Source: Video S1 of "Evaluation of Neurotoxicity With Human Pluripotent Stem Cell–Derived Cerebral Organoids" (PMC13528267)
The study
A methods paper on growing cerebral organoids (three-dimensional aggregates of neural cells with dorsal forebrain cell types) from human induced pluripotent stem cells, and on testing how added chemicals affect neurogenesis and neuronal activity in them. The example chemical is 4-aminopyridine, a potassium channel blocker.

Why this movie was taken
It is the example recording for the calcium imaging protocol. In that protocol, live organoids are loaded with the dye Fluo-4 AM (shown in grey; brighter when calcium in the cell rises), washed in artificial cerebrospinal fluid and imaged by fluorescence or confocal microscopy with 488 nm excitation. Single panel, one field, 512 by 512 pixels. Recorded at 2 Hz (one frame every 0.5 s); the printed clock runs from 0.0 to 179.5 s, and playback is sped up to 13 frames per second. No scale bar. The caption does not give the organoid's age or cell line, or say whether 4-aminopyridine was present. Organoids can drift in the dish during imaging.

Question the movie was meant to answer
How does the calcium signal of individual cells in the organoid behave over the recording, and how do cells compare with one another?

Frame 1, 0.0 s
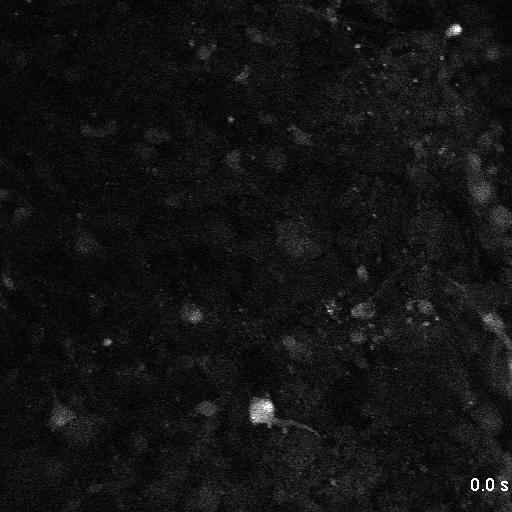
The tissue is a living human cerebral organoid, in which stem cell-derived neural progenitors, neurons and, at later ages, often glia pack together in a dorsal forebrain-like mass. Neurons at rest hold cytosolic calcium near 100 nM by pumping it out of the cell and into the endoplasmic reticulum. When a neuron fires, voltage-gated channels open and calcium floods in within milliseconds, then is cleared over hundreds of milliseconds to seconds; progenitors and glia typically produce slower rises, largely by release from internal stores. Fluo-4 reports these changes, and sampling every 0.5 s should catch bursts but not resolve single spikes. The recording asks which cells have such transients, how often, and whether cells share them.

At the start most cells are dim, as expected of low resting calcium, while a few somata stand out. The brightest has a rounded body and one tapering process with small side protrusions, a neuron-like shape, although Fluo-4 does not identify cell type. Its brightness could mean a transient under way, sustained high calcium in a stressed cell, or simply heavier dye loading; one frame of a non-ratiometric dye cannot separate these. The small bright specks are probably debris or dye trapped in compartments, so only change over time will reveal activity.

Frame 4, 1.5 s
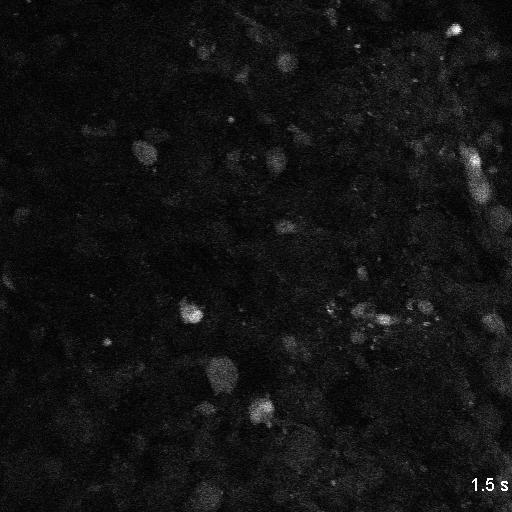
Many cells fire brief calcium transients at different moments, so activity looks largely asynchronous. By 0.5 s several previously dim cells have lit up, two of them with long processes, as expected if voltage-gated channels admit calcium during spikes or short bursts. A large soma beside the upper tissue is bright only at 0.5 s, while others fade over about a second; differences in spike number, buffering and pumping could explain this. Other cells first light at 1.0 or 1.5 s. The soma left of centre dims and then brightens beyond its starting level, suggesting a second transient. Neighbours stay in place, so drift does not explain these changes.

The brightest starting cell dims, and its process fades ahead of its soma, so part of that signal was a decaying transient. Thin processes probably clear calcium faster because they have more pumping membrane per volume. These abrupt onsets and quick decays favour neuronal firing over slow store release, but Fluo-4 cannot prove it.

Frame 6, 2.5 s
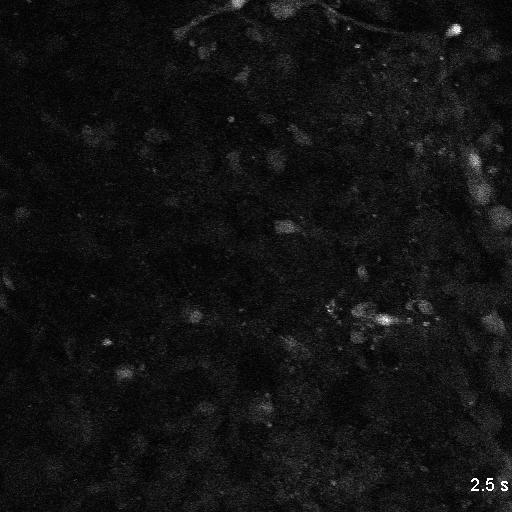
Individual neurons keep firing on their own schedules, with new cells rising while earlier ones recover. Between 2.0 and 2.5 s, two bodies at the upper edge and the long, thin processes running from them light up together. Calcium reaching this much of the arbor within one sample fits spikes opening voltage-gated channels along the membrane; a slow store-driven wave is less likely. The edge cuts off the bodies, so this could be one cell or two firing together.

Recovery rates differ. The large soma low in the tissue is nearly back to background by 2.0 s, while the soma left of centre and the brightest starting cell fade over about a second. Briefer firing or weaker calcium buffering could explain the quick return. A cell in the speckled cluster dips at 2.0 s and brightens again with its process at 2.5 s, probably a renewed burst. The compact cell near the upper right corner stays bright, suggesting sustained calcium or heavy dye loading.

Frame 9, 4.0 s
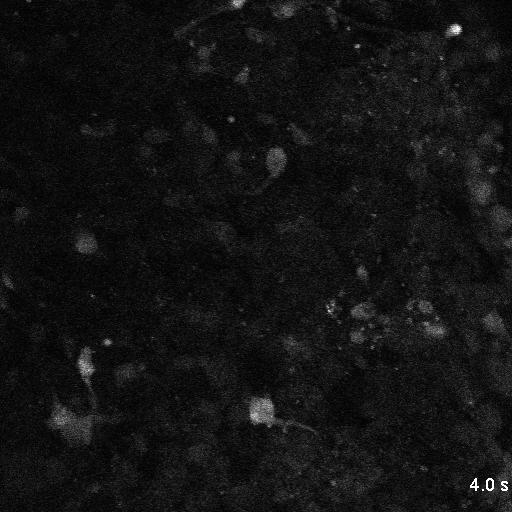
Firing remains mostly asynchronous, but some cells now repeat or share their transients. The two upper-edge bodies and their long processes dim at 3.0 s, light up together again at 3.5 s, and the processes fade by 4.0 s. This second joint rise makes coincidence less likely, supporting one neuron or a coupled pair, and the short gap fits repeated bursts.

In the lower left, a spindle-shaped cell and the larger, angular cell below it brighten together at 3.5 s and further by 4.0 s. The faint light at the angular cell's edge at 3.0 s is probably a separate small, upright cell overlapping it, because the rest of the angular cell is still dark then. The spindle cell's process reaches toward the angular cell, so they may be synaptically or electrically coupled, though shared input or chance could also explain one joint rise. The stepwise rise probably reflects calcium accumulating over several spikes; store release is possible.

Elsewhere, several somata light for a single sample, whereas the round left-side soma stays raised from 3.0 to 4.0 s. At 4.0 s the brightest starting cell and a round, tapering soma fire again with their processes, the first sign that individual cells repeat at intervals of several seconds.

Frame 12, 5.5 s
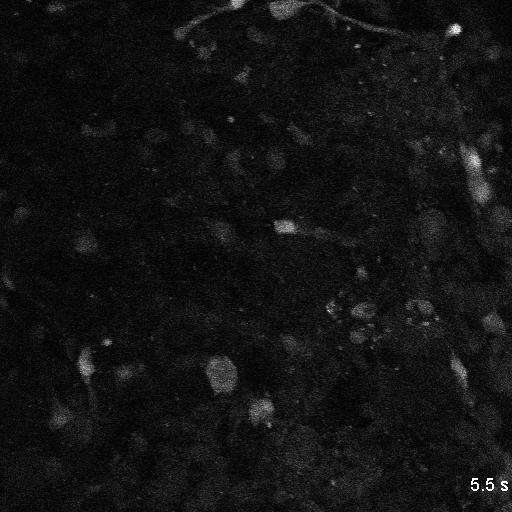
The neurons continue to fire largely independently, but the pair at the upper edge again acts as one unit. Its processes are dark and its bodies fading at 4.5 and 5.0 s, then all light together for a third time at 5.5 s, strengthening the case for one neuron or a linked pair. Its three bursts start at 2.5, 3.5 and 5.5 s, gaps of 1 and 2 s, so it repeats without a fixed period.

The lower-left pair now separates: the angular cell declines steadily from 4.5 s while the spindle cell stays near its peak. Strong electrical coupling would have to coexist with different firing or clearance, so shared input or chance becomes more plausible.

A large round soma right of centre jumps at 4.5 s and decays over the next second, as expected of brief calcium entry followed by pumping. A central cell with a process and two adjoining bodies near the right margin rise at 5.0 s and remain bright at 5.5 s, probably reflecting longer bursts, although store release could contribute. For the right-margin pair this is a repeat of its joint rise at 1.0 s, a gap of 4 s.

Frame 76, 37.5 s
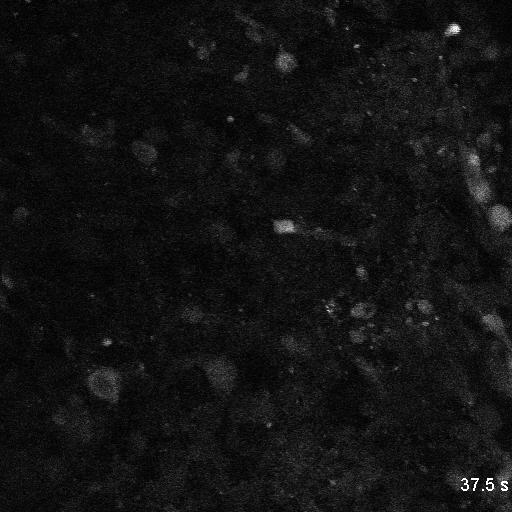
Over the first half minute most active cells settle into their own repeated cycle, each firing, recovering fully and firing again. The tapering round soma lights about every 3.5 s, the right-margin pair about every 4.5 s, the angular lower-left cell about every 6.5 s, and the large soma low in the tissue every 1 to 1.5 s, too fast for this sampling to give its true period. Such steady but different intervals suggest intrinsic pacing in each cell; private rhythmic input is also possible.

Between 32.0 and 37.5 s the large low soma brightens at 32.5, 33.5, 35.0 and 36.0 s. The central cell fires at 34.5 and again with its process at 37.0 to 37.5 s. The right-margin bodies decay together, jump at 36.0 s and decay again, as one cell or a coupled pair would.

Kinetics differ widely: a cell beside the speckled cluster flares at 32.5 s and is nearly gone by 33.5 s, while a soma left of centre decays over about 3 s, perhaps through slower clearance or continued firing.

Other cells fire rarely. The upper-edge pair fires only at 13.0 and 24.5 s, the elongated lower-edge cells once, at 20.0 s. The compact upper-right cell stays bright without transients.

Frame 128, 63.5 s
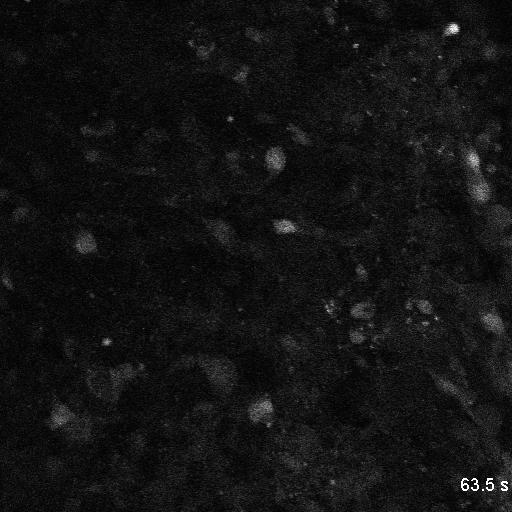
The network keeps its regime of repeated firing and recovery about a minute in, but new cells are joining. A large top soma, quiet since 18.5 s, begins firing at 43.5 s and speeds from intervals of about 3 s to about 2 s. The large oval soma beside the central cell fires for the first time since a single transient at 24.0 s, at 45.5, 48.0 and 52.0 s, then falls silent. Rising excitability or new excitatory input could recruit them.

Near 61 s many cells are lit, but they start in a stagger: the central cell and the elongated lower-edge cells at 60.5 s, the right-margin pair, the round soma right of centre and the brightest starting cell at 61.0 s. No more cells start than independent rhythms would bring together by chance.

The top soma shows a bright rim around a dark centre at 59.5 s and is more even at 60.0 s. Calcium probably enters at the plasma membrane and reaches the nucleus later, favouring channel entry.

The round soma below the right-margin pair fires at 46.5 and 57.0 s, 1 to 1.5 s after bursts of the pair at 45.0 and 56.0 s, yet stays quiet after the pair's other bursts. It is a separate cell that may receive input from the pair. The compact upper-right cell remains steadily bright.

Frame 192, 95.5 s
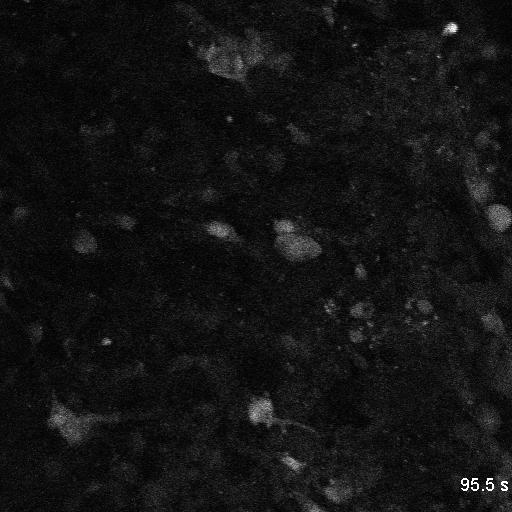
Between about one and one and a half minutes several cells change firing mode, each at its own time. The large oval soma, silent since 52.0 s, restarts at 68.5 s with transients 1 to 2.5 s apart and then settles to one every 4 to 5 s. The elongated lower-edge cells, which had fired only three times, begin repeating at 80.0 s and burst together at 93.0 and 94.5 to 95.0 s. A neighbour of the large top soma starts at 85.5 s, while the large low soma abruptly slows near 87 s from about 1.2 s to about 3.5 s between transients. Changes scattered in time suggest shifts in each cell's own excitability or local input, not a field-wide switch.

Steady cells continue: the brightest starting cell fires with its thin process at 90.0 and 95.5 s. The oval soma rises at 94.5 s, half a second before the central cell, and was fading at 91.5 s while the central cell was lit, so they are not tightly locked. The round soma below the right-margin pair rises within half a second of the pair near 73.5, 80 and 90 s, which makes a link more likely.

The top soma is again rimmed at 90.5 and 93.0 s and more even half a second later. A bipolar-looking cell loses its process before its soma between 94.0 and 95.0 s, in line with faster clearance in thin processes.

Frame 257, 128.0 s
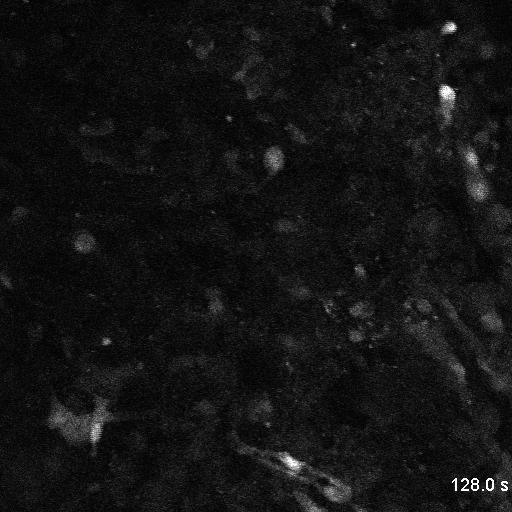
Two minutes in, some cells fire so fast that calcium no longer returns to rest between bursts, while most still recover. The long bipolar cell at upper left, earlier an occasional firer, bursts about every 1.5 s from 103.5 to 122.5 s with calcium staying raised throughout. It then dims over about 3.5 s, soma and processes nearly together. This slow fall follows prolonged firing, so loaded stores and buffers or a few last spikes could explain it. A large soma near the lower right margin also fires rapidly but stops after 118 s and stays dark.

The elongated lower-edge cells keep a clear rhythm, their bodies and processes lighting together about every 2 s until 122 s and then at 125.0 and 127.0 s, so they are slowing. Their floor between bursts is higher than before they became active. Intrinsic pacemaking or rhythmic input could drive this.

The central cell and its process light at 123.5 to 124.0 and 126.5 s, but the oval soma beside it fires between, at 124.5 s, so they are separate cells. The right-margin pair flares together by 126.0 s and declines over about 2 s, as one cell or a coupled pair would. At 128.0 s a previously silent cell just above it lights for the first time.

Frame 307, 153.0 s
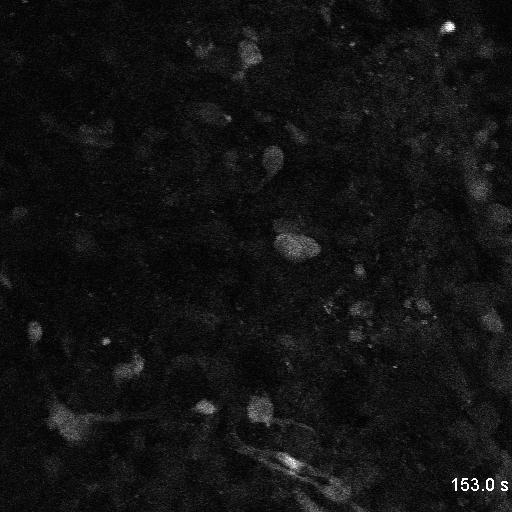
At two and a half minutes the neurons still fire in recurrent bursts, and several now have similar intervals. The elongated lower-edge pair fires throughout, about every 3 s, slower than the 2 s or so it kept before. The tapering round soma, right of the bipolar cell, also fires about every 3 s and starts within a second of that pair from 130.5 s on, including near 147, 150 and 153 s. The central cell lights with its process at 148.0 and 151.0 s. Shared rhythmic input could align them, but cells with nearly equal intrinsic periods stay aligned for many cycles without any connection, so this is only suggestive.

Not every cell follows. The oval soma fires at 152.0 to 153.0 s, after the central cell has faded, and the neighbour of the large top soma has become the fastest clear rhythm, about every 1.5 s, with calcium not falling fully between bursts. The angular lower-left cell fires with its long process at 153.0 s while its spindle neighbour is dark, further weakening strong coupling between them.

The right-margin pair fires at 133.0, 139.0 and 145.5 s and then pauses. The round soma below it follows each burst within about a second, which fits input from the pair or drive common to both.

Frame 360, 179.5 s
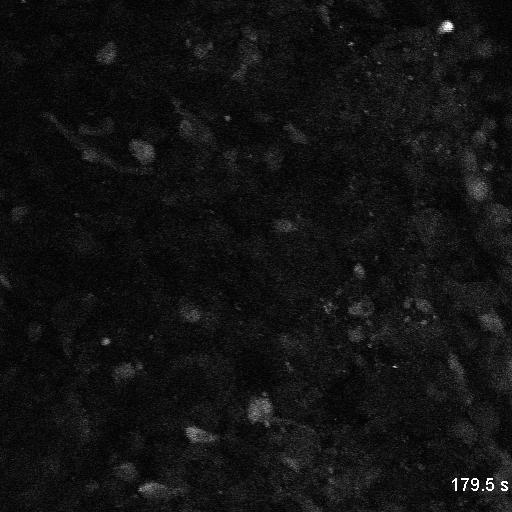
The network ends as it began, with most cells bursting and recovering and no broad rise in resting calcium. The tapering round soma and the lower-edge pair are bright together at 174.0 s and again at 177.5 s. Between 156 and 170 s, however, the lower-edge pair led by 0.5 to 1.5 s, and at 173.5 s the tapering soma led. This wandering lag, with both cycling every 3 to 4 s, is compatible with separate rhythms of similar period; weak coupling is possible. The central cell follows them at 174.5 and 178.0 s, but its lag behind the lower-edge pair varies from cycle to cycle, so its recruitment by that pair is not supported.

The upper-edge pair lights with its long processes at 154.0, 174.5 and 176.0 s, so it fires in rare single bursts or short groups. The right-margin pair has slowed and become irregular, firing at 157.0, 166.5, 171.5 and 177.0 s, and its last three transients last about 1 s at half height against about 2 s before, probably through shorter firing or faster clearance. The round soma below it rises at 158.5, 167.0 and 176.5 s and fades over about 2 s. At 176.5 s it starts before the pair, so the pair cannot simply drive it; common or mutual input would fit better.

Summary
The organoid contains many cells that admit calcium in brief bursts and then clear it, with no broad rise in resting calcium from 0.0 to 179.5 s. Abrupt onsets that often include the processes favour neurons firing and opening voltage-gated channels, although Fluo-4 cannot identify cell type. Most transients fall by two thirds in about 0.5 to 2 s. Only the fastest firers, such as the bipolar cell from 103.5 to 122.5 s, stay raised between bursts.

Many cells repeat at steady intervals of their own: about 3 s for the central cell, 3 to 4.5 s for the tapering soma, 5 to 6.5 s for the angular cell. The right-margin pair fires 32 times and both bodies rise together within the sampling limit each time, as one cell or a tightly coupled pair would. Other cells are recruited or fall silent at scattered times: the oval soma becomes regular from 68.5 s, the lower-edge pair from 80.0 s, and a soma near the lower right margin stops after 118 s. The compact upper-right cell stays bright without transients, so its signal is not evidence of firing.

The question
The movie answers this for calcium, not for circuitry. Individual cells give recurrent transients that differ in interval, duration and persistence. Among 27 traced cells, starts coincide across pairs about as often as independent rhythms would, and no moment gathers more starts than chance, including 61.0 s. Almost all cells were likewise asynchronous in another human cerebral organoid study at day 76 (PMC6739638). The similar timing of the lower-edge pair and tapering soma after 130 s is suggestive but could arise from nearly equal periods. Sampling at 2 Hz hides spikes and short delays, slight drift and unequal dye loading limit amplitude comparisons, and with no stated control no effect of 4-aminopyridine can be judged.

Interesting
The round soma below the right-margin pair is the best candidate for a functional link. Eighteen of its 20 transients start between 0.5 s before and 1.5 s after a pair burst, against about 9 expected by chance. It skips many early bursts and locks more closely after 90 s. I am fairly confident of the association, but it was noticed after looking; two starts ahead of the pair argue against simple one-way drive. Paired recording with synaptic and gap junction blockers would test it.

The right-margin pair slows from intervals of about 4 to 5 s to about 5 to 7 s, with pauses from 145.5 to 157.0 and 157.0 to 166.5 s. Its calcium rises grow in both bodies while their resting signal stays level, so a simple change of focus does not explain it easily. Longer gaps may let channels or stores recover, and light exposure could contribute. Lower light and patch recording would test this.

Two somata, at the top and lower left, start many transients with a bright rim and dark centre that evens out by the next sample, in about nine of ten events. A fixed dye pattern would not change this way, so delayed nuclear calcium is likely. In hippocampal neurons the nuclear envelope adds no measurable delay (PMC1950097), so diffusion across these large somata is my guess. A nuclear marker and faster imaging would test it.

